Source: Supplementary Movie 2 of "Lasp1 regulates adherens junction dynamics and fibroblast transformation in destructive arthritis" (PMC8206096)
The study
The authors work with fibroblast-like synoviocytes (FLS), the fibroblasts of the joint lining, from human patients and mouse models of rheumatoid arthritis, and test what the adaptor protein Lasp1 does in these cells.

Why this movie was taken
It is part of a modified scratch assay. FLS from hTNFtg/Lasp1-/- mice (human TNF transgenic mice, which develop arthritis, with Lasp1 deleted) were grown to about 90% confluence in ibidi chambers; removing the chambers left a cell-free gap. The companion Movie 1 shows hTNFtg FLS that still have Lasp1. Single panel, greyscale transmitted light, no fluorescent marker. The stated timing is one image every 5 min for 24 h, but the file holds about 423 distinct frames, more than that would give, so the exact timing is uncertain. No clock or scale bar is visible in the frames supplied. The genotype is assigned from the file order and movie number, not from a label.

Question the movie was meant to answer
How do cells without Lasp1 behave at the edges of a cell-free gap, in movement, shape and contact with neighbours?

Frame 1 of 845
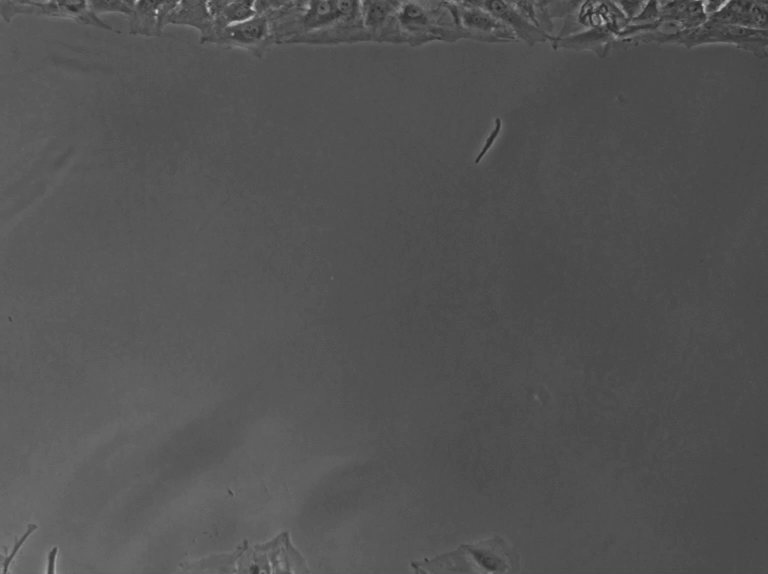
Synovial fibroblasts line the joint and are held together by adherens junctions, chiefly cadherin-11, coupled through catenins to the actin cytoskeleton. In arthritis they become invasive, which requires them to extend actin-driven protrusions, grip the matrix through focal adhesions, contract their rear, and loosen or remodel contacts with neighbours. Lasp1 binds actin and is known from other cells to sit at focal adhesions and leading edges, so deleting it could affect protrusion, adhesion turnover or cell-cell coupling. The gap tests this: by removing neighbours on one side, it frees the border cells to polarise and advance, either as a connected sheet or as single cells.

These cells, assigned as hTNFtg/Lasp1-/-, have barely begun to respond. On the denser side they are packed flank to flank, and their shared margin is nearly straight, probably still moulded by the removed chamber wall; only a few short, pointed protrusions break it. Along the opposite border just a couple of flat, spread cells are in view, so that front is mostly outside the field or sparser. The space between holds no clearly identifiable cells; the thin dark slivers look like debris. One still image cannot show whether the contacts are stable or the protrusions are growing.

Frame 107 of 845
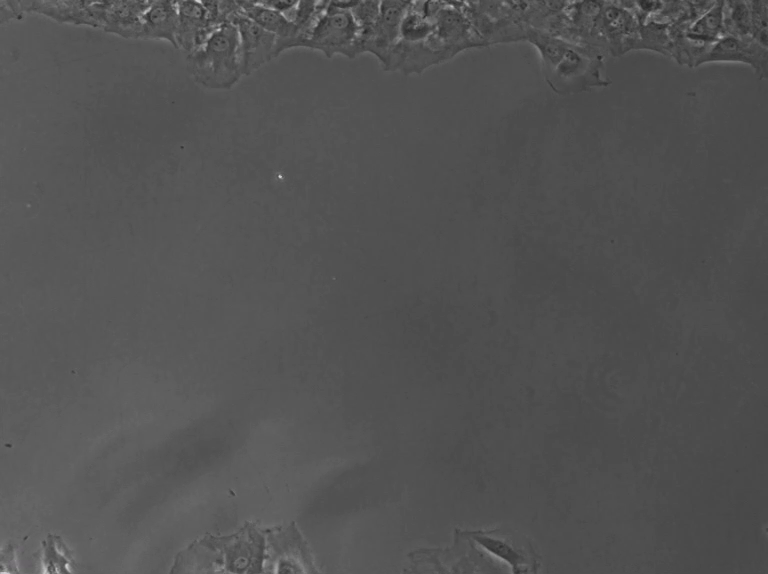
The border cells have begun to polarise into the gap, but they are doing so unevenly and without leaving their neighbours. The once straight margin is now scalloped: a few cells push out broad, thin lamellae, while the membrane between them curves inward. Such lamellae are typically driven by branched actin growing against the membrane. The inward arcs probably mark contractile actin bundles strung between adhesions, so the edge is pulling as well as pushing.

One leader bulged gradually from the packed layer. Another first stretched into a narrow, raised body reaching the border, then flattened into a fan there, still touching the sheet behind it. The cell beside it very probably divided: it abruptly withdrew its lamella into a refractile body held by thin fibres, became two dark bodies joined by a narrowing thread, and parted. One daughter slid along the fan cell's tail and spread against its rear, so division itself supplied the leader with a follower; the other stayed back in the sheet. Without Lasp1 these cells can therefore still protrude, spread, divide and regain adhesion, although this movie alone cannot show whether they do so less well than controls.

The opposite border's cells have reshaped but scarcely advanced, and no cell has detached into the gap. The sliver in the open area vanished early, supporting debris.

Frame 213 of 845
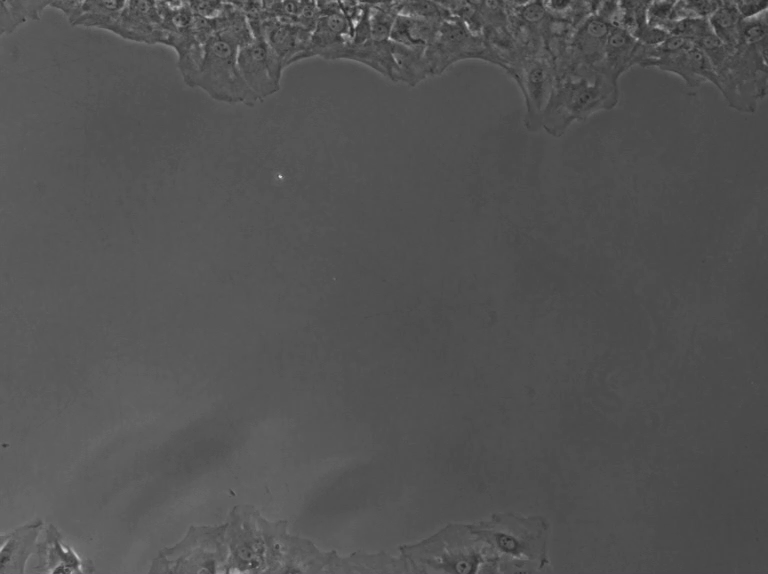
The front is now advancing as small connected groups, with followers drawn up beside the leaders. The leader that had fanned out first drew in to a compact body, then pushed a pointed process into the gap and moved its nucleus forward after it. The daughter cell tucked behind it followed, and the two now lie side by side as the furthest-reaching lobe, still joined to the sheet. This looks like repeated protrusion, adhesion and contraction, with cadherin contacts probably helping to draw in the follower, although open space alone could also attract it.

The other lobe is several cells wide and gained less ground. Between lobes, the smooth arcs moved forward only slightly and so deepened, consistent with contractile edge bundles hung between advancing anchors.

Across the gap, a narrow, raised cell has flattened, and thin lamellae now nearly or fully bridge the two neighbouring patches, so cells there are spreading sideways as well as forward. No cell has broken away, which suggests that cohesion persists without Lasp1.

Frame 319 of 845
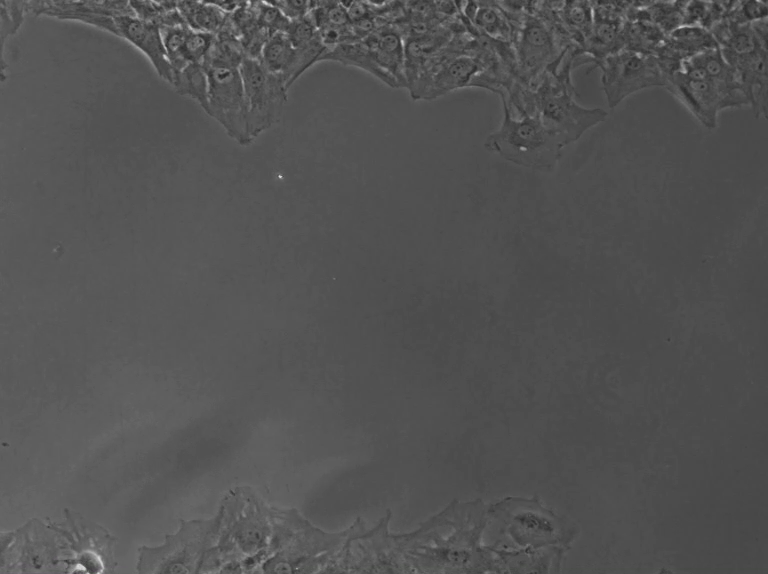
The front still advances as connected groups, but holding on to neighbours is now putting strain on the sheet. The leading pair narrowed to a point, and the two cells then changed places: the daughter that had been following drew level with the old leader, passed it, spread a broad lamella and carried its nucleus farthest into the gap. The lead therefore passes between attached cells rather than belonging to one. As they advanced, a smooth, round opening appeared where the displaced leader had bordered the next cells, while a thin side process still nearly or fully bridges them farther forward. Traction has probably pulled the bodies apart locally without breaking the outer link; its rounded rim fits tension in the edge.

The other main lobe, previously slower, has tapered to a multicellular wedge and gained similar ground. Across the gap, lamellae have joined the two central patches and grown spiky protrusions, but advance remains small. One cell near that border drew its body into a raised, dark arc around a small, smooth opening behind it while its fringed lamella stayed spread, which fits local tension rather than rounding for division. No cell has escaped into the gap.

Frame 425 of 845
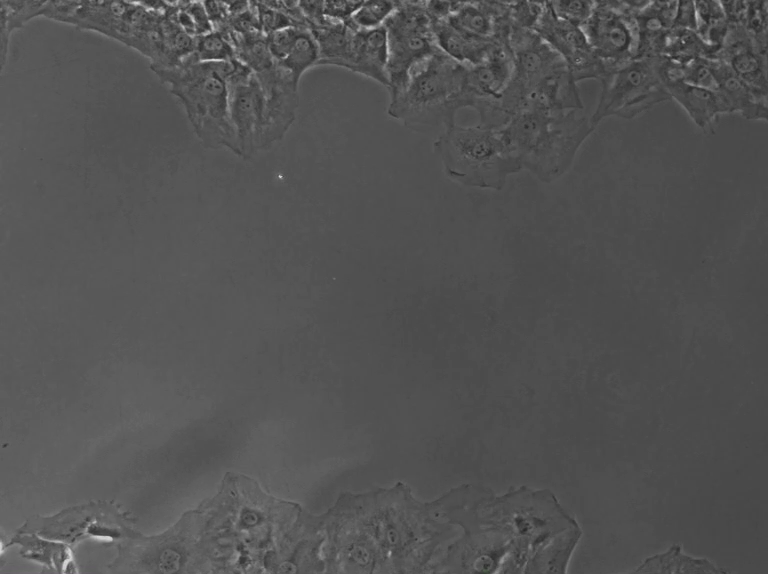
The leading group is now gaining width and contacts more than ground. Its foremost cell steered sideways along the front: its lamella and then its nucleus shifted toward the neighbouring border cells, which spread to meet it. The two sides have joined around a small round window, so this cell-free hole arose by enclosure. The older opening on the group's other flank has shrunk while the bridge outside it broadened, so the strain I inferred there has not torn the sheet. New contacts probably let cadherins link the neighbours' actin, though overlapping lamellae could look similar.

The other lobe has blunted from a wedge into a broad fan, while the arc between the lobes narrowed and its base held still, consistent with a tensed edge.

Opposite, the patches form a more continuous front with modest advance. The arched cell there very probably divided: it abruptly withdrew its fringed lamella into a refractile sphere with a dark centre, which lengthened and became two bodies. One flattened first toward the gap and regrew a spiky lamella; the other stayed refractile a little longer, then spread back along the border. Bodies briefly seen in the gap were probably floating debris, so there is still no clear escape.

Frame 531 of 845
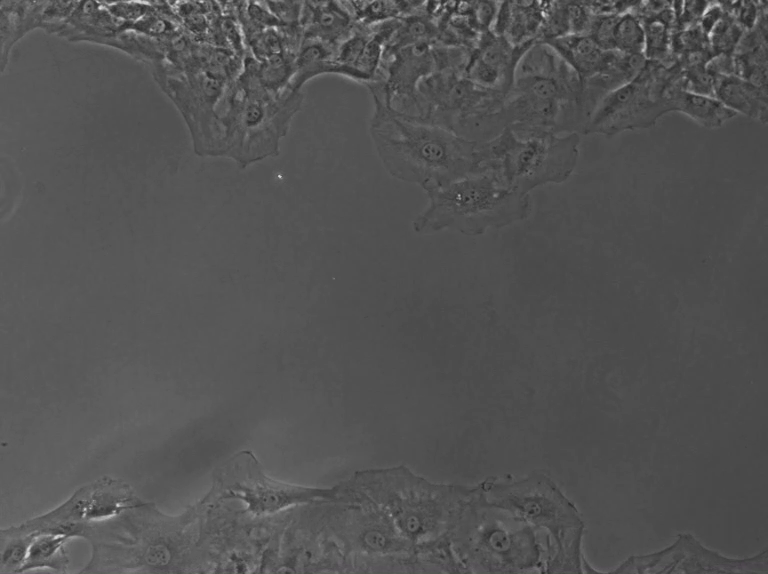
The leading group has turned its new side contact into forward advance: the neighbour that met the foremost cell is now following it. The window between them closed early, then the neighbour spread a broad lamella and moved its nucleus well into the gap. This favours real attachment over brief overlap, though adherens junctions are not visible. The leader itself drew into a thicker body with a sharp border against this follower, then flattened and spread farther forward, fitting another cycle of contraction and protrusion. Refractile granules appeared around its nucleus; they could be lipid droplets or endocytic vesicles.

Behind the group, the older opening is no longer distinct, and a bright, arched edge now marks the rear margin of a broad, flat cell that fills in between the group and the sheet. The other lobe shuffled its nuclei with little net gain, and the arc between them stayed nearly in place.

Opposite, the respreading cells near the border have rejoined the front: one set flattened around clear nuclei, while the daughter nearer the gap stayed a thick, bright-edged spindle along the border, tapering to a thin process. An outlying patch spread close to its neighbours. Still no cell has detached.

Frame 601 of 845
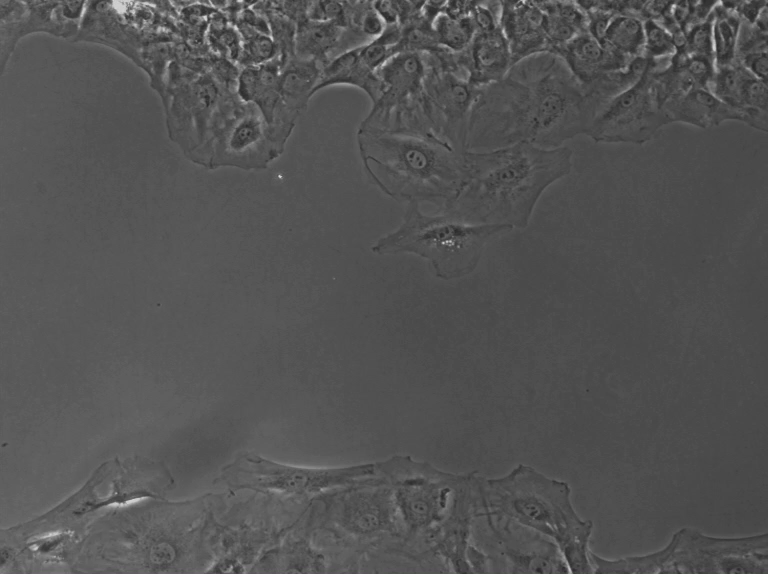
The leader is pulling ahead, but its followers move with it, so the group stretches without breaking. The leader first reached sideways along the front, drew its body into a spindle lying across the direction of advance, then late on sent a short new lamella into the gap. Its nucleus advanced too, probably carried by actomyosin contraction. Its granules now sit mainly ahead of the nucleus. Thin membrane still links it to the two followers; the one beside the incurved flank advanced most, while the other shows sharper borders, perhaps from tension or folding.

Behind them, the broad, flat cell widened further within its arched rear margin, keeping the area between group and sheet covered.

In the other lobe, a nucleus moved forward with little gain at the edge. Opposite, small openings closed, one cell stretched along the front and another spread a ruffling lamella, with the outlying patch now apparently touching. Those cells still favour coverage over advance, and none has clearly detached.

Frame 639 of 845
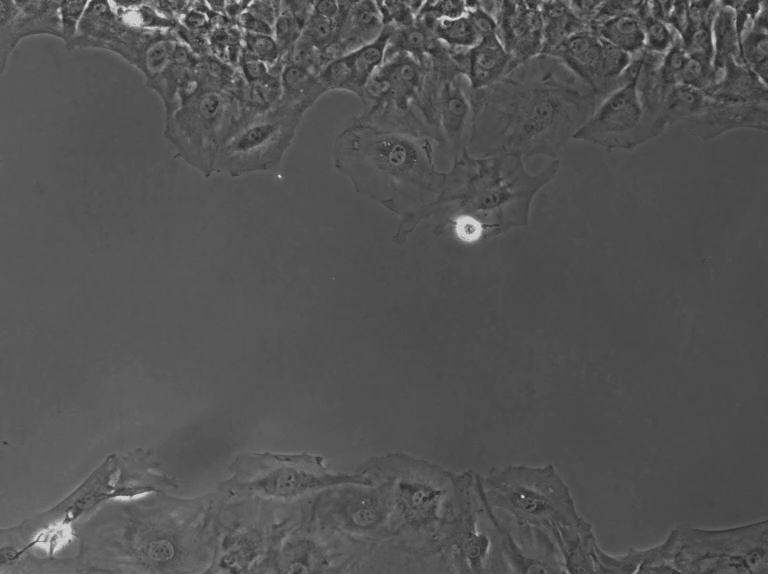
The leader has stopped pulling the group and rounded up, probably to enter mitosis. Through most of the interval it stayed flat, spreading a thin lamella into the gap, while its granules scattered late. It then abruptly drew into a refractile sphere with a dark centre beside the follower on its outer flank, giving up its ground. Mitotic cells elsewhere dismantle focal adhesions and stiffen their actin cortex, leaving thin tethers like the dark strand seen here; the centre could be condensed chromosomes, but detachment or early death could look similar.

The followers stayed spread. One extended lamella beyond its former margin, marked by a dark ridge, into the incurved flank, and later a process toward the leader's former place. The other's nucleus moved toward the rounded leader, while a small round opening appeared at its rear, probably from local tension.

Opposite, a cell behind the front very probably divided slightly earlier: it contracted into a dark-centred refractile sphere, became two-lobed, and is now a bright, irregular pair of bodies throwing out spiky tethers as it respreads. The rest of that front gained little.

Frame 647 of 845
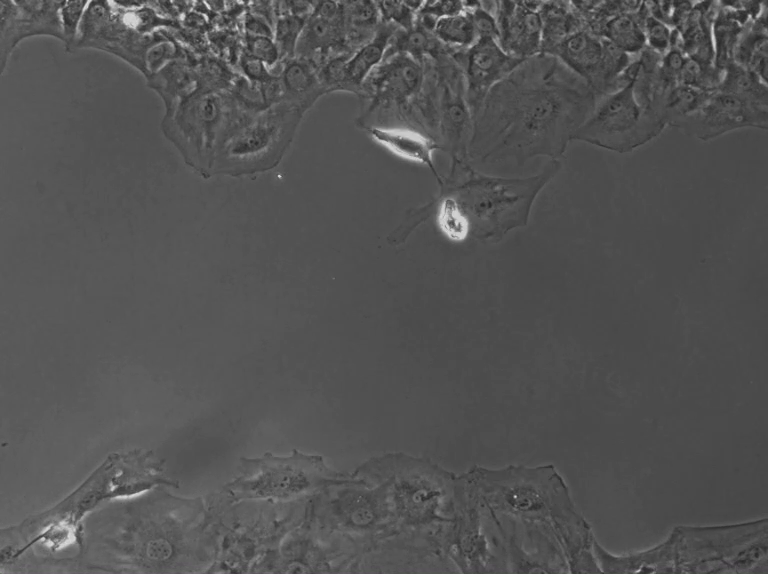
The follower beside the incurved flank has now lost most of its spread area too, leaving the group's advance much weakened. Its lamella first withdrew along the flank and thinned, with small dark folds where the edge gathered. The cell then abruptly shortened into a thick, refractile spindle. Such sudden loss of spreading resembles the leader's rounding, so early mitotic rounding is the likelier cause, although adhesions failing under actomyosin tension after the leader let go could look the same. It still touches the sheet behind, and a taut strand links it to the other follower, so contact outlasted spreading.

The thin process reaching toward the leader's former place survived this collapse, so it more likely belongs to the other follower than to this one, as I suggested.

The rounded leader drifted slightly forward, flattened to an oval, then became elongated and irregular while still touching the spread follower. That could be division beginning, but two daughters are not resolved, and blebbing or respreading remains possible. The opposite front changed little.

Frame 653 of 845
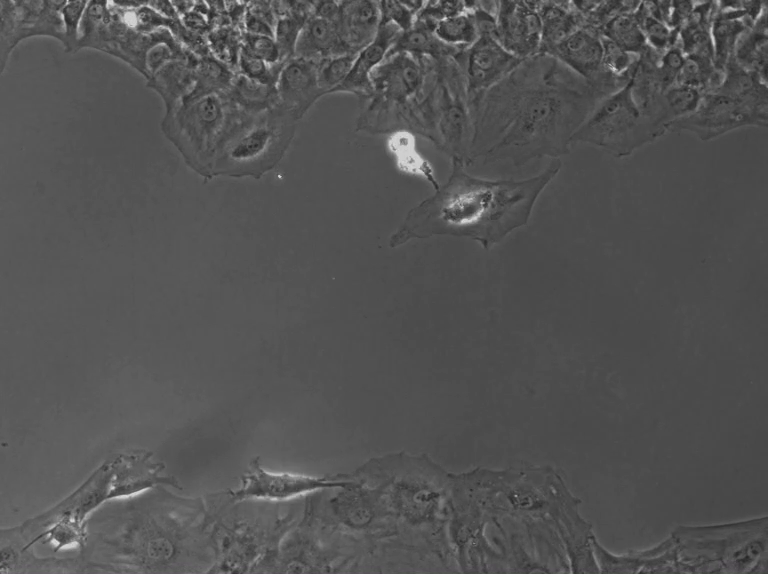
The leader is now re-adhering while its neighbour rounds further. The leader's refractile mass lowered in steps into a granular oval within the outline of the spread follower, and membrane filled the notch up to the forward process, whose edge now bows between pointed anchors. That fits renewed adhesion and tension, and argues against death. Respreading is what a cell leaving mitosis would do, yet no furrow or second daughter resolved, so it may have left mitosis without splitting; overlap or engulfment by the follower could also hide a daughter.

The cell beside the incurved flank withdrew its far tip, rounded into a dark-centred oval, then abruptly became two-lobed. A cleavage furrow after mitotic rounding would look like this, but the unequal lobes and newly beaded strand could equally reflect blebbing. The strand still tethers it to the spread cell.

Opposite, a flat border cell abruptly contracted late into a thick spindle along the front, still attached at its ends, surrendering its forward lamella. Its suddenness matches the other roundings, so it is probably entering mitosis, though simple loss of adhesion could look alike.

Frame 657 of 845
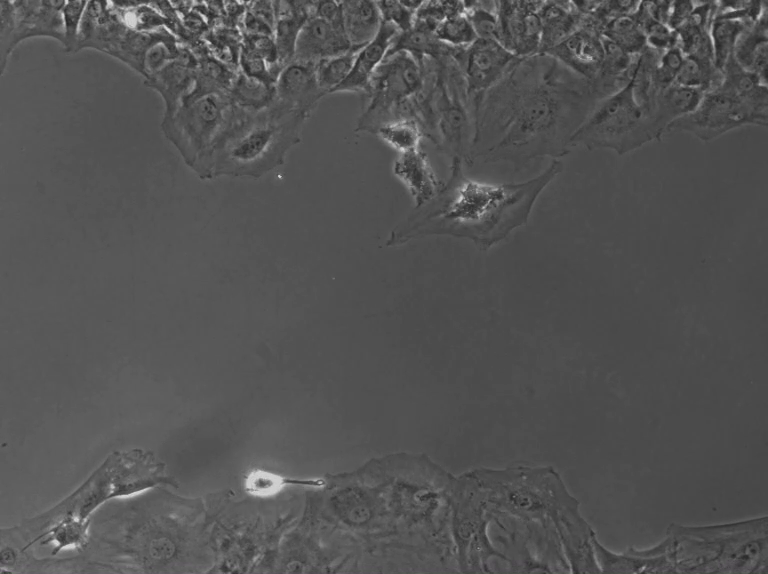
The cell beside the incurved flank is regaining adhesion as two joined bodies, which strengthens the case that it divided. Its bright lobes first stretched along the line between sheet and spread cell, then abruptly flattened into two granular patches separated by a narrow waist: one against the sheet, the other touching the spread cell. Daughters spreading before abscission would look like this, as their cortex softens and new adhesions form. Two nuclei are not resolved, so one constricted cell respreading remains possible.

The leader's granular mass beside the spread cell's centre also lost refractility and grew more ragged, fitting further flattening. Its course of rounding and respreading resembles its neighbour's, but its daughters remain unseen.

Opposite, the spindle drew in its near end and rounded into a dark-centred body, trailing one taut, knob-tipped fibre along the front. This strengthens mitotic rounding, although partial detachment could look alike.

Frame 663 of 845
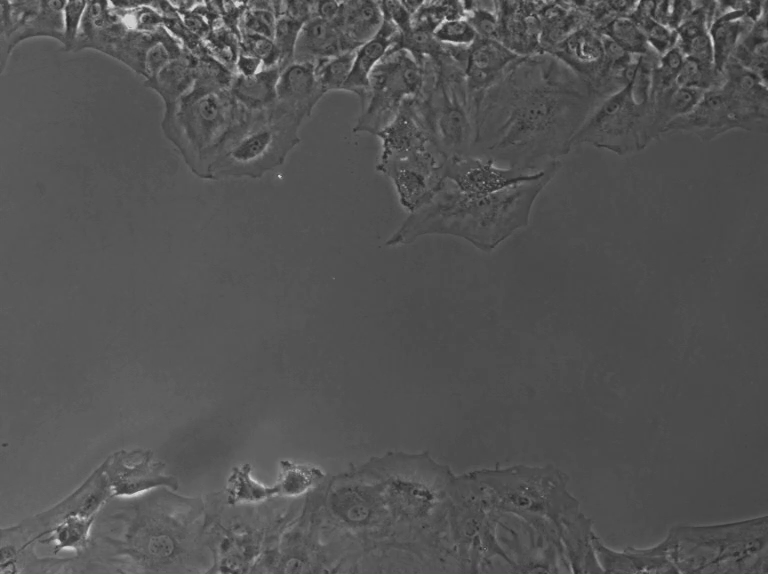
The contracted cell on the opposite border very probably divided, and its two halves are already re-adhering along the front. The rounded body became two touching, dark-centred spheres in line with its taut fibre, then abruptly spread into ragged patches joined by a bright arc, now thinned to a narrow waist. That order fits cleavage, cortical softening and daughters pulling apart on a persisting bridge, though separate nuclei are not resolved. One patch now occupies the fibre's course; in other cells, retraction fibres left during rounding orient the spindle and guide respreading, which may explain this axis.

The similar sequence strengthens division for the cell beside the incurved flank: its two granular patches flattened further, with thin membrane filling in around them and reaching the spread cell. The leader's mass has lost nearly all refractility and sent a dark process toward the outer flank, so it is respreading, but its division remains unproven.

Neither front gained clear ground; adhesion is being rebuilt first, and no cell has detached.

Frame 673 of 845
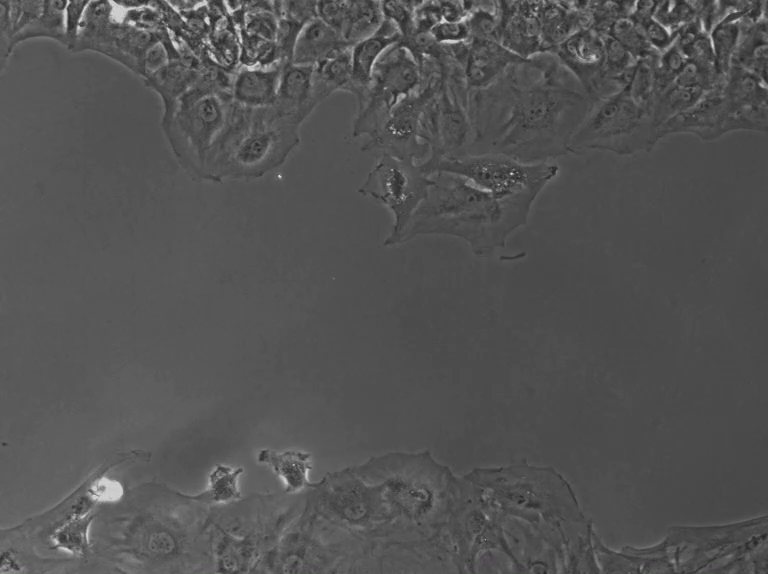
Division is now temporarily replacing migration at both borders. Opposite, the two daughters crawled apart as spiky, contracted cells; their bridge thinned to a thread and was lost late. Opposing traction, with or without completed abscission, could break it. Each still touches the border, but they no longer touch each other, so separation here follows division rather than escape.

Farther along that front, another cell abruptly drew its forward lamella into a refractile sphere, leaving thin fibres where it had spread. Its dark centre broadened and the body then lengthened, fitting mitosis nearing division, though no furrow has resolved.

In the leading group, the two patches beside the incurved flank parted into separate flat cells, each with its own granule cluster: one merging with the sheet, the other spreading thin, pointed lamellae into the gap beside the spread cell. This makes division very likely. The leader's granular body flattened into a spindle with a bright border against the spread cell, so the two look like separate cells, which argues against engulfment. The group's forward edge barely changed.

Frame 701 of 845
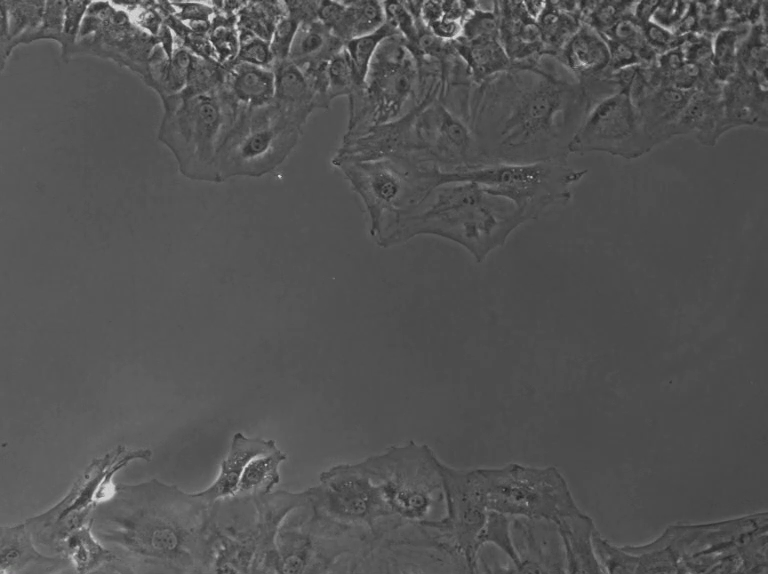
The newly divided cells are rebuilding contact as they respread, and on the opposite border one of them left the front only to come back. That daughter first stretched into a thick spindle parallel to the border, with a foot at each end and no visible link to the front: the first brief detachment in this movie. Its near foot reached its sister, and the body then shortened toward her, trailing a long tail that soon retracted. The two flattened together, separated by a sharp bright boundary. Traction through the new contact probably pulled it in, although its own crawling would suffice; adherens junctions remain unseen.

Beside them, the refractile sphere probably divided. It lengthened early, with two dark centres showing briefly; one end then flattened into a dark, slender body along the border while the other stayed refractile, and a bright boundary now separates them. No clear furrow resolved.

In the leading group, the daughter beside the incurved flank spread flat around a distinct nucleus and rejoined the sheet at a shared pointed anchor. The leader thinned into a long spindle reaching outward. The group regained coverage, but little forward ground.

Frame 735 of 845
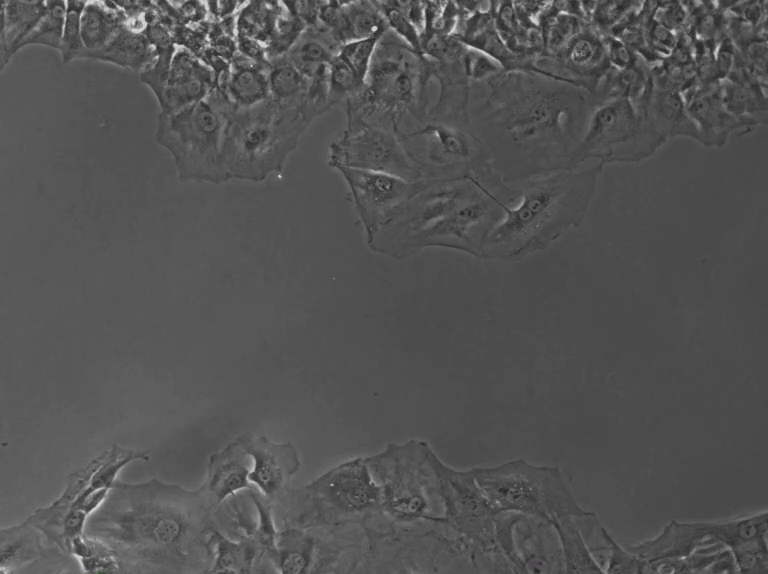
The leader is turning its regained adhesion into width: its spindle has opened into a broad, thin lamella. Its inner tail narrowed to a taut thread tethering it to the cells behind, while the new lamella spread to the outer-flank border cells and largely filled the notch there. Protrusion probably anchored the front while contraction withdrew the rear, closing ranks more than gaining ground. Two rounded bodies now lie side by side in its centre, each with its own pale rim and dark, nucleolus-like spots. They are very probably two nuclei rather than two nucleoli, so the leader seems to have divided its nucleus without splitting, which would explain the missing daughters.

Opposite, the reunited sisters shuffled and flattened further, then a bright-rimmed, rounded feature appeared late along their boundary, probably an opening as they pull apart, though a fold is possible. Both still touch the border. The former sphere's refractile part has flattened into a second slender body alongside the first, which strengthens division there. The other lobe hardly changed.

